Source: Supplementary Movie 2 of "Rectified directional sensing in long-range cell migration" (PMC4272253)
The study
The authors use a microfluidic chamber with three computer-controlled inlet flows to expose isolated Dictyostelium discoideum amoebae to moving gradients of the chemoattractant cAMP, and measure cell movement and activation of the small GTPase Ras.

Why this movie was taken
It shows cell behaviour under repeated artificial cAMP waves, built to be spatially symmetric and similar in size to natural ones (about 850 µm wide, larger than the field). Green is the imposed wave profile, reported by fluorescein mixed into the cAMP solution (source 1 µM cAMP for such waves); magenta is the cells. The chamber experiments used starved, cAMP-pulsed AX4 cells expressing RFP-RBD, a probe for active Ras; the caption does not name the strain or probe, so this is likely but not stated here. No drug is mentioned. Single overlaid panel, field 0.3 mm × 0.3 mm. Wave period 6.5 min; one image every 15 s. The caption gives 26 min in total; the printed clock (apparently min:s) runs from 00:00 to 11:15 in the usable frames supplied.

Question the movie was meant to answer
How, if at all, do isolated cells move as artificial cAMP waves pass over them?

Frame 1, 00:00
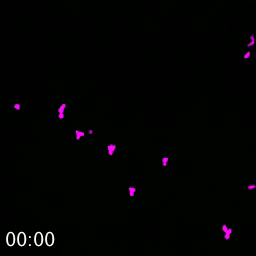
These are starved *Dictyostelium* amoebae, which would normally relay cAMP waves and crawl toward the aggregation centre that emits them. In earlier work, cAMP binding to the receptor cAR1 activates G proteins and then Ras, which helps drive actin-based pseudopods toward higher cAMP, while slower inhibition lets the cell adapt. A passing wave poses a problem for this system: its gradient points toward the source as cAMP rises, then away as it falls. Here flow imposes the symmetric wave and the cells are sparse, so relay by neighbours should contribute little. The experiment can therefore ask whether single cells follow both slopes, only one, or neither.

The cells are currently at or near baseline cAMP, because no fluorescein is detectable anywhere in the field; this could be before the first wave or between waves. About ten cells lie scattered, mostly well apart. Several are forked or elongated, which suggests they are already extending pseudopods without a detectable stimulus. Three near the middle are wedge- or T-shaped with their broad ends facing the same way, perhaps polarity left from earlier exposure, though one frame cannot show direction of travel. The cell signal is nearly saturated and coarse, so it reports outlines; if the probe is RFP-RBD, Ras activity at the membrane cannot be read here.

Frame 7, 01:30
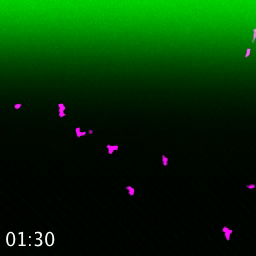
The first cAMP wave is now sweeping in, and the amoebae nearest its source are the first to meet a rising gradient. Fluorescein becomes clearly detectable there at about 01:00 and brightens steeply by 01:30. The two cells already well inside it change most. The forked one straightens into a narrow form along the gradient between 01:00 and 01:15 and shifts roughly 7–9 µm sourceward, though the field edge now cuts it off. Its neighbour turns from oblique to aligned, its front gaining about 4 µm and its thin rear about 1 µm. Probably cAR1 is more occupied on the source-facing side, so Ras and actin assembly concentrate there and competing pseudopods are lost. Two cells are weak evidence, and the forked one had begun losing an arm by 00:45, before fluorescein was detectable around it; that could be spontaneous or a response to cAMP too dilute to see.

The cells farther away, at little or no detectable cAMP, keep reshaping with little net travel. One mid-field cell puts out a sourceward arm of about 3 µm at 00:45, again ahead of any visible signal, consistent with unguided pseudopod activity. The broad ends noted earlier turn out to face the source, which fits polarity left by a previous wave but does not prove it.

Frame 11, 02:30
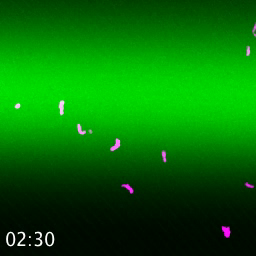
The rising front of the wave has now reached most of the amoebae, and more of them polarise and advance toward its source, strengthening what two cells only suggested earlier. The T-shaped cell gives up its fork, bends into a J and pushes one front about 8 µm up-gradient; four other mid-field cells advance their fronts roughly 3–6 µm, the slender one most, with rears following by about 2–4 µm. Reshaping starts while fluorescein is barely detectable, so these cells probably sense nanomolar cAMP, with Ras and actin favouring the source-facing side. The farthest cell, still near baseline, stays irregular and barely moves. One rounded cell in high cAMP does not advance, so responsiveness varies.

The crest has just passed the two cells nearest the source, reversing their gradient. Neither has turned back: the fully visible one stays narrow and has edged sourceward. Memory of the first polarity could explain this, but about 15–30 s of falling cAMP is too short to judge. Cells look paler through overlap with fluorescein, not a Ras change.

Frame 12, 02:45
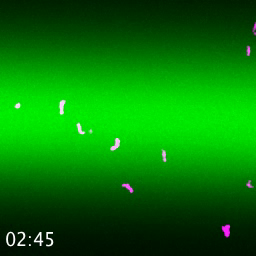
The rising front is now recruiting amoebae farther from the source. The clearest response is in the cell at the field edge, which had been lying across the gradient: it pushes a new pseudopod about 2–3 µm toward rising cAMP while keeping an older side arm. This looks like a new front forming from the cell's flank rather than the whole cell turning, probably because Ras and actin are activated locally on the better-occupied side. The slender mid-field cell extends a thin sourceward tip of 1–2 µm. The others still on the rising slope, including the J-shaped cell that was T-shaped at 01:30, gain roughly 1 µm or less, near the limit of what one interval can show.

The crest has moved about 25–30 µm and now lies just past the bent-rod cell beside the rounded one, which keeps its sourceward front. The fully visible cell behind the crest has had roughly 35–40 s of falling cAMP without reversing or clearly advancing, slightly favouring persistent polarity or adaptation over rapid turning.

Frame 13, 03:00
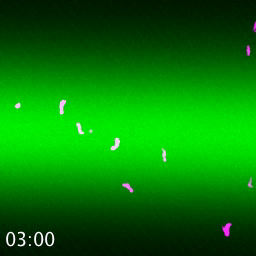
The wave's leading edge is now engaging the farthest amoeba, which had stayed irregular near baseline. It gathers its broad outline into one lobe extending about 2–3 µm toward the source, although fluorescein there is only faint. This fits local Ras and actin activation by low cAMP, but a single lobe could still be a spontaneous pseudopod. The edge cell higher on the rising slope makes the recruitment case better: its new flank pseudopod lengthens another 2–3 µm into a thin sourceward projection, so the new front is being sustained. The slender mid-field cell, close to the approaching crest, also lengthens its thin tip by 1–2 µm while its rear stays put. The others on the rising slope gain 1 µm or less.

The crest has moved roughly 20 µm, leaving the bent-rod cell in falling cAMP; its front bends slightly sideways but does not reverse. The J-shaped cell is only now meeting the crest. The narrow, fully visible cell nearest the source has now had about 50 s of falling cAMP and still edges less than 1 µm sourceward, while its cut-off neighbour draws in its visible rear. No cell has yet turned to chase the crest, which continues to favour retained polarity or adaptation.

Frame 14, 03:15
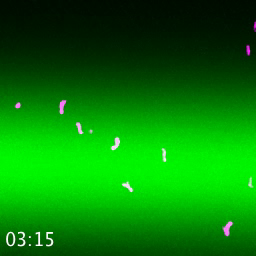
The farthest amoeba now looks guided rather than merely restless. Its source-facing lobe lengthens another 2 µm or so, angled slightly sideways, as fluorescein around it rises clearly, which makes a purely spontaneous pseudopod less likely. The forked mid-field cell, still just ahead of the crest, pushes a small bud of 1–2 µm from its flank toward the source while keeping its older arm. This resembles what the edge cell did at 02:45, probably local Ras and actin activation on the up-gradient side. The edge cell itself now barely extends, perhaps because the crest is near.

The crest has advanced about 40 µm, so the gradient has now reversed for most mid-field cells. None puts out a pseudopod toward the departing crest. The J-shaped cell edges about 1 µm sourceward, and its neighbour on the source side draws in a small side foot at its rear, the end now facing higher cAMP. The narrow cell nearest the source, after about 65 s of falling cAMP, keeps its orientation. Retained polarity or adaptation still fits best, but movement is slight enough that simple stalling remains possible.

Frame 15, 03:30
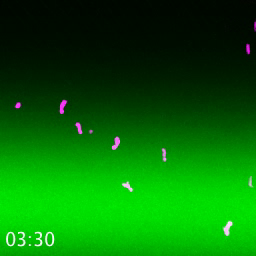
Nearly every amoeba is now on the falling side of the wave, yet all keep their sourceward polarity, even though the gradient across them points the other way. The narrow cell nearest the source gives the clearest evidence: after about 80 s of falling cAMP, with fluorescein around it almost gone, both its ends shift roughly 1.5 µm toward the source. Coordinated movement of front and rear weakens simple stalling for this cell and fits a retained front, perhaps because adaptation keeps Ras from being reactivated at the rear.

The J-shaped cell draws in its hooked rear slightly as its front edges forward, and its neighbour on the source side has lost its small rear foot. The crest has advanced roughly 50 µm past the forked cell and the edge cell; the former barely changes, while the latter's tip gains about 1 µm. The farthest cell, the only one clearly still in rising cAMP, keeps its sourceward lobe but hardly extends it. Slight movements still make a slow reversal possible.

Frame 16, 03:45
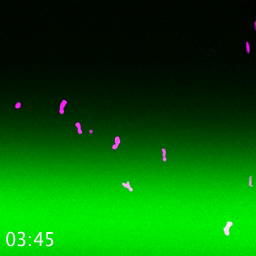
The cell nearest the source is renewing its advance as cAMP around it returns close to baseline. About 100 s after the crest passed, its source-facing tip tapers and extends roughly 2.5 µm while its rear follows by about 1 µm. This strengthens the case for a retained front in this cell. With fluorescein now barely detectable there, however, the movement mainly shows persistence as the stimulus fades, probably through lasting cytoskeletal polarity, and says less about resisting a reversed gradient.

The test of the reversed slope is in the mid-field cells, and these nearly stand still. The J-shaped cell draws its hooked rear in by no more than 1 µm, and the forked and edge cells hold their shapes, with no new pseudopod toward the departing crest. Falling cAMP may therefore stall cells without erasing their orientation. The farthest cell, now near the crest, smooths a slight flank bump and stops extending, as expected when its gradient flattens.

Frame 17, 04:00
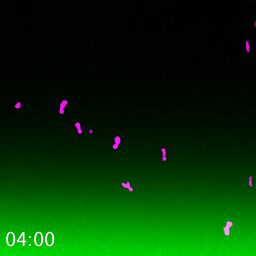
The whole population is now in falling cAMP, and no amoeba turns toward the departing crest. The crest has reached or left the far edge of the field, so the gradient has just reversed for the farthest cell too; it keeps its outline and sourceward lobe, but 15 s is too brief to judge. The forked cell offers a stronger test: the steep back of the wave sweeps over it, fluorescein drops sharply, and it neither advances nor forms a new front.

Several mid-field cells make only small rear adjustments. The J-shaped cell pulls its hooked rear in by about 1 µm, and the narrow cell beside it shortens similarly. Rears contracting while fronts stay put suggests stalled protrusion with polarity intact, probably because falling receptor occupancy leaves adapted cells too inhibited to reactivate Ras at the rear. The narrow cell nearest the source, near baseline cAMP, shifts both ends another 1 µm or so sourceward, again showing persistence rather than guidance.

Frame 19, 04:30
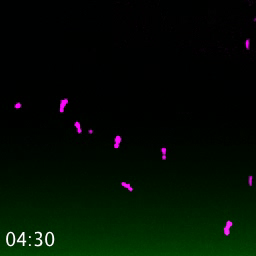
The wave is draining away, and falling cAMP still fails to draw the amoebae after it: none extends a front toward the departing crest. Fluorescein drops slowly at first, then sharply across the far part of the field between 04:15 and 04:30. The forked cell withdraws the roughly 2 µm sourceward bud it had grown near the crest, leaving a plain oblique rod. Memory therefore varies: this young side pseudopod is lost, probably because Ras and actin activity was not sustained, while better-established fronts persist.

The bent-rod cell shifts its front about 1 µm and its rear about 2 µm sourceward and broadens its front. The narrow mid-field cell also widens its front as its rear moves in by about 1 µm, and the J-shaped cell straightens its hook. Near baseline cAMP, the narrow cell nearest the source advances its front by 1–2 µm while its rear catches up by about 4 µm, so it shortens as it travels. The slight stall may be easing, but this is persistence rather than guidance. The farthest cell, after about 30 s of falling cAMP, keeps its sourceward lobe and gains about 1 µm.

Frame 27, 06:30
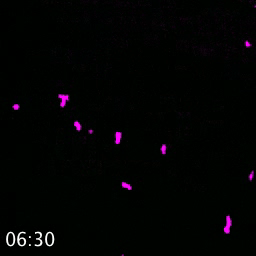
The wave has gone, and several amoebae keep migrating toward its source with no detectable cAMP to guide them. Fluorescein vanishes by 04:45, yet two mid-field cells and the edge cell carry front and rear about 4–6 µm sourceward by 06:30. The farthest cell extends its front about 6 µm, its rear following less. Any residual gradient too weak to detect should be flat or point away from the source, so memory of the rising front is the likelier driver. Shape cannot tell whether that memory sits in the cytoskeleton or upstream: in other work, memory of Ras activation persists even when actin assembly is blocked (reviewed in PMC4859573).

That memory fades unevenly. The bent-rod cell stretches its front nearly 10 µm by 05:30, sprouts a side branch, then draws its tip back about 4 µm and splits into a T as its rear catches up, a shape it had not shown before. Without a gradient, pseudopods probably compete again. The narrow cell nearest the source shortens and stops, while the forked cell becomes stubbier without travelling. The recovery phase may thus be erasing polarity before the next wave.

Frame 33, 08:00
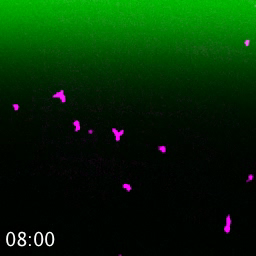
The second wave is reaching amoebae whose first-wave polarity has mostly weakened, though not vanished. Before fluorescein reappears near the source at 07:15, travel slows. The cell that became T-shaped at 06:30 drops one arm and keeps the other sideways. From 07:30 it buds a new sourceward tip, and by 08:00 its rear is about 5 µm farther sourceward. Fluorescein around it is still at background when the bud starts and only faint by 08:00, so either very dilute cAMP or a spontaneous pseudopod could explain it.

The rod-shaped mid-field cell splits its front into a Y, with both arms on its source-facing half. In other work, *Dictyostelium* pseudopods arise mainly by splitting, and selective retraction keeps those better aligned with the gradient (PMC2729408), so residual polarity probably limits where these arms form. Its neighbour rounds up, and the edge cell draws its front back about 4 µm, so memory fades unevenly. The cell nearest the source, already in strong rising cAMP, shifts only 1–2 µm sourceward, a weaker sign of renewed guidance. The farthest cell barely changes.

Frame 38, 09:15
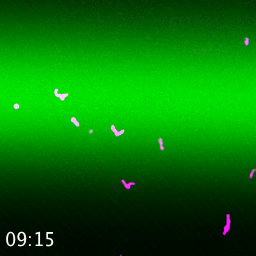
The second rising front is re-guiding the amoebae, showing that fading polarity after the first wave did not cost them responsiveness. The rounded mid-field cell gives the clearest case: it buds toward the source at 08:30, where fluorescein is still faint, then elongates, its front gaining about 9 µm and its rear about 3 µm. The edge cell and the hooked mid-field cell shift 3–6 µm the same way.

The farthest cell, near baseline, first errs: from 08:15 to 09:00 it pushes a projection about 4–5 µm out of its rear, away from the source. It begins withdrawing this by 09:15, as its sourceward tip gains about 2–3 µm and faint cAMP arrives. This wrong-way protrusion belongs to the quiet phase rather than to falling cAMP, so it is probably spontaneous.

The Y-shaped cell pulls in its rear stem by about 6 µm but keeps both arms, while the forked cell compacts and then sprouts two source-facing arms. The gradient probably biases Ras and actin toward that side without immediately choosing one winner. The T-like cell loses its 07:30 bud by 08:30 despite rising cAMP, so that bud now looks more spontaneous; instead, a side arm hooks sourceward.

The cell nearest the source, in falling cAMP for about 30 s, does not reverse.

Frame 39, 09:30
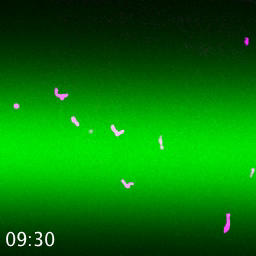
The second crest is outrunning the amoebae's ability to change shape. It sweeps roughly 65 µm in 15 s, reversing the gradient for most mid-field cells, and none grows a front toward it. The T-like cell, now well into falling cAMP, straightens its hooked arm slightly but advances by no more than about 0.5 µm. The Y-shaped and rounded cells barely change, and the cell nearest the source has had about 45 s of falling cAMP without turning. This repeats the first wave's asymmetry, although a few seconds behind the crest is too brief to test most cells.

The slender cell beside the Y-shaped one makes the clearest advance: its front gains about 3 µm and its rear about 1 µm as the crest reaches it, probably finishing a protrusion begun on the rising slope. The farthest cell, now clearly in rising cAMP, draws in about 2 µm more of the projection it had extended away from the source and advances its front about 1 µm, so the gradient is probably correcting a misplaced pseudopod. The forked cell keeps both arms.

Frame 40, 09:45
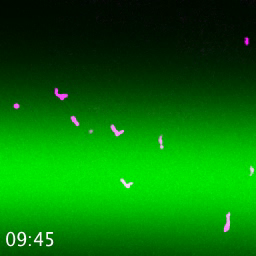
The amoebae now split by which slope of the wave they are on: those ahead of or just meeting the crest still advance, while those behind it mostly stand still. As the crest moves roughly 30 µm, the edge cell shifts both ends about 2 µm sourceward and broadens its front. The farthest cell, in rising cAMP, moves front and rear 1–1.5 µm and tapers its tip, strengthening the case that its earlier change was guided. The forked cell's longer arm edges about 1 µm sourceward. Both arms remain, but the shorter one has shrunk by nearly 2 µm since 09:15, so competition between them may be starting to resolve while cAMP is still rising.

Behind the crest, the T-like, rounded and Y-shaped cells hold their outlines, and the cell nearest the source has not turned after about 60 s of falling cAMP. The slender cell still drifts less than 1 µm sourceward, probably on retained polarity. Adaptation probably prevents Ras and actin from building new fronts on the crest-facing side, though most of these cells have had only 15–30 s to respond.

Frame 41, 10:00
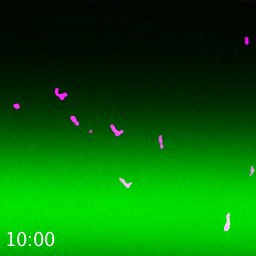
The forked amoeba goes on favouring one front as the crest leaves it behind. Its longer source-facing arm extends about 1–2 µm, obliquely across the gradient, while the shorter arm draws in by another 1–2 µm. Because the shorter arm was already shrinking on the rising slope, that slope may have biased Ras and actin toward the longer one, but random competition between pseudopods could do the same.

The crest advances about 40 µm to reach the farthest cell, whose front stalls as its rear draws in by about 1 µm; its front also stalled at the first crest.

The mid-field cells, now in steeply falling cAMP, send no front after the crest. The T-like cell curls an arm tip about 1 µm sourceward, and the rounded cell becomes slightly oval across the gradient rather than along it, so it shows no guidance. The cell nearest the source still does not turn after about 75 s of falling cAMP, again favouring retained polarity or adaptation.

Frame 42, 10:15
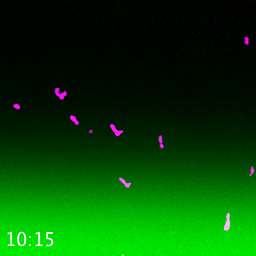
Falling cAMP now covers every fully visible amoeba, and still none grows a front toward the departing crest, which has moved roughly 50 µm to the far edge of the field. The forked cell draws in its short arm by about another 1 µm while its longer arm gains less than that. The preference for the longer arm therefore continues on the back of the wave, probably as competition between fronts already formed, with adaptation keeping Ras from opening new ones.

The T-like cell curves both arms inward and bends one tip about 1–2 µm sourceward, and the short oblique cell beside it shifts both ends about 1 µm the same way. The Y-shaped cell holds its outline, as does the cell nearest the source after about 90 s of falling cAMP. The farthest cell tucks in its rear by about 1 µm without extending its front, much as its front stalled at the first crest.

Near the crest, another cell's tip re-enters the field by 1–2 µm, perhaps advancing sourceward. It had peeped in on and off between 06:15 and 09:15, so this could also be ordinary probing; its body is hidden.

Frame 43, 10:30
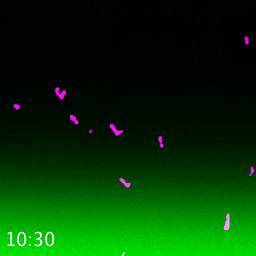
The back of the second wave is passing over the amoebae, and they mostly stall or shrink slightly rather than turn round. Fluorescein falls steeply around the far cells, with the crest now at or beyond the field edge, yet no fully visible cell grows a front after it. The slender cell and the farthest cell each draw both ends in by about 1 µm or less. The forked cell's longer arm stops extending and may retract slightly, so the preference seen at 10:00 is no longer advancing. Falling receptor occupancy probably reduces protrusion while the body still contracts, although these changes are close to the limit of one interval.

The T-like cell draws its arms closer together without clear travel in nearly cleared cAMP. The cell nearest the source holds its position after about 105 s of falling cAMP.

The partly hidden cell near the crest pushes its thin tip another 2–3 µm into the field, strengthening the reading of a sourceward advance, probably begun on the rising slope.

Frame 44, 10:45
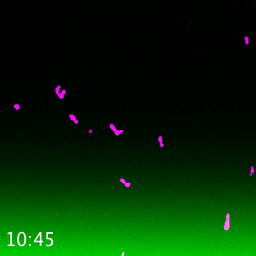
The second wave is leaving, and the amoebae hold their orientation without following it. The whole field is now in falling cAMP, as fluorescein dims even at the far edge. The partly hidden cell there stops advancing, its tip gaining well under 1 µm after 2–3 µm in the previous interval. This is what a front driven by the rising slope should do once its gradient reverses, although one interval and a hidden body make it weak evidence.

The T-like cell is the main exception: with cAMP around it almost cleared, one arm straightens and extends roughly 2 µm sourceward while its base stays put. It moved the same way at about this phase of the first wave, so protrusion probably resumes from retained polarity as the signal clears, though its other arm persists.

The forked cell narrows at its waist and its longer arm gains nothing, supporting a stall. The farthest cell, after about 45 s of falling cAMP, and the cell nearest the source, after about 120 s, do not turn.

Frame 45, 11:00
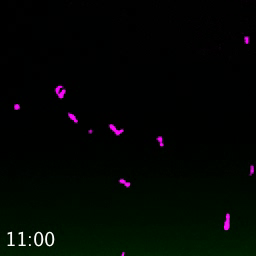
The amoebae have come through the second wave without reversing, and a few resume protrusion as the stimulus disappears. Fluorescein drops in 15 s from strong to faint even at the far edge, matching the abrupt clearing between 04:15 and 04:30, so little of the reversed gradient is left to follow.

The short oblique cell tapers and extends about 2 µm obliquely toward the source, its rear following by 1–1.5 µm, so the whole cell is moving; the edge cell's front and rear each gain about 1 µm the same way. Both sit in little or no detectable cAMP, so retained polarity is the likelier driver. Elsewhere protrusion is less directed: the slender cell buds 1–2 µm sideways from its source-facing end, and the T-like cell's arm curls toward its partner, nearly closing a ring. The straightening of that arm at 10:45 was therefore not the start of a sustained sourceward advance. Pseudopods may be escaping both guidance and inhibition.

The forked cell's longer arm only tilts slightly, while the farthest cell, after about 60 s of falling cAMP, holds still.

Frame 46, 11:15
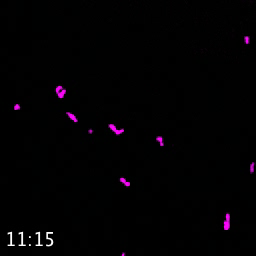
The amoebae have now passed through both waves without following either crest away, and with fluorescein undetectable across the field, any movement is on memory rather than guidance. The edge cell gives the strongest evidence: its front and rear both shift about 3 µm sourceward, so the extension seen at 11:00 has become brisker whole-cell travel. The short oblique cell pushes its tapered tip another 2 µm, largely sideways, with its rear barely following. Retained polarity probably drives both, as after the first wave.

Recovery is uneven. The forked cell edges about 1 µm sourceward, perhaps the end of its stall, while the slender cell's side bud gains no more than 1 µm. The ring-shaped T-like cell, the farthest cell and the cell nearest the source make no net advance.

In two waves, then, many cells advance on the rising slope, and none clearly reverses on the falling one. That could yield net sourceward movement from a symmetric signal. Adaptation combined with retained polarity remains the likeliest explanation, but Ras activity itself cannot be read here, nor can the place where the memory is held.

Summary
Starved *Dictyostelium* cells normally find an aggregation centre by reading cAMP waves, in which rising cAMP points toward the source and falling cAMP away from it. In earlier work, cAR1 signals through Ras to actin, and slower inhibition lets cells adapt. Here, scattered amoebae began near baseline (00:00). As the first wave rose (01:00–03:15), most elongated and pushed fronts sourceward, sometimes from a flank. Behind the crest (about 03:15–04:30) most stalled or crept onward, and none clearly turned. After clearance (04:45–06:30) several kept travelling, then shortened or branched as polarity weakened. The second wave repeated much of this: renewed fronts from 08:30, little movement behind the crest (09:30–10:45), and patchy resumption by 11:15. The clearest wrong-way protrusion (farthest cell, 08:15–09:00) arose between waves, not in falling cAMP, and was withdrawn as cAMP rose. Probably adaptation prevents a new front opening on the crest-facing side while retained polarity keeps the old one. The signal here showed outlines, so Ras activity was not measured. In the study's companion movie of one cell, the active-Ras probe gathers at the source-facing edge as cAMP rises, fades before the crest, and does not appear at the rear as cAMP falls, which fits.

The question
Isolated cells move toward the wave source in steps, although the wave is symmetric. From 00:00 to 11:15, eight trackable cells ended roughly 11–24 µm sourceward, and none ended farther from the source. A rounded cell and a small, dim object stayed within about 1 µm, which argues against image drift. The movie answers the direction clearly: 00:00, 06:30 and 11:15 show the net travel, and 03:15 and 10:00 show no reversal behind the crest. It answers the mechanism only partly. Some travel came after clearance, many cells already faced the source at the start, some reshaping began before fluorescein was detectable, only the first two of four recorded waves are described here, and there is no opposite-direction or no-wave control.

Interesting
First, the travel is not confined to rising cAMP. Several mid-field cells moved about as far from 03:15 to 06:30 (6–8 µm) as before it (5–8 µm), with 4–6 µm of that after clearance, so memory may add substantially to each step. I am fairly sure of the movement, less of its cause: the memory could be cytoskeletal, but other work reports that Ras activity is suppressed when cAMP falls and that memory of Ras activation persists even with actin assembly blocked (PMC4859573). Removing cAMP at the crest, or reversing the next wave's direction, while imaging active Ras and F-actin would test it.

Second, cells split their fronts as polarity fades (T shape at 06:30, Y shape at 08:00), and some keep two arms through much of a wave (the forked cell's shorter arm shrinks only from about 09:30). The gradient may bias where fronts form first and select a winner more slowly. I am moderately sure. Pseudopod tracking in many cells, with and without waves, could test this.

Third, the rounded cell barely moved despite two waves. It may be developmentally behind, low in cAR1, or unhealthy; with one cell, I cannot tell. A cAR1 reporter, a Ras translocation assay under uniform cAMP and a viability dye would separate these.

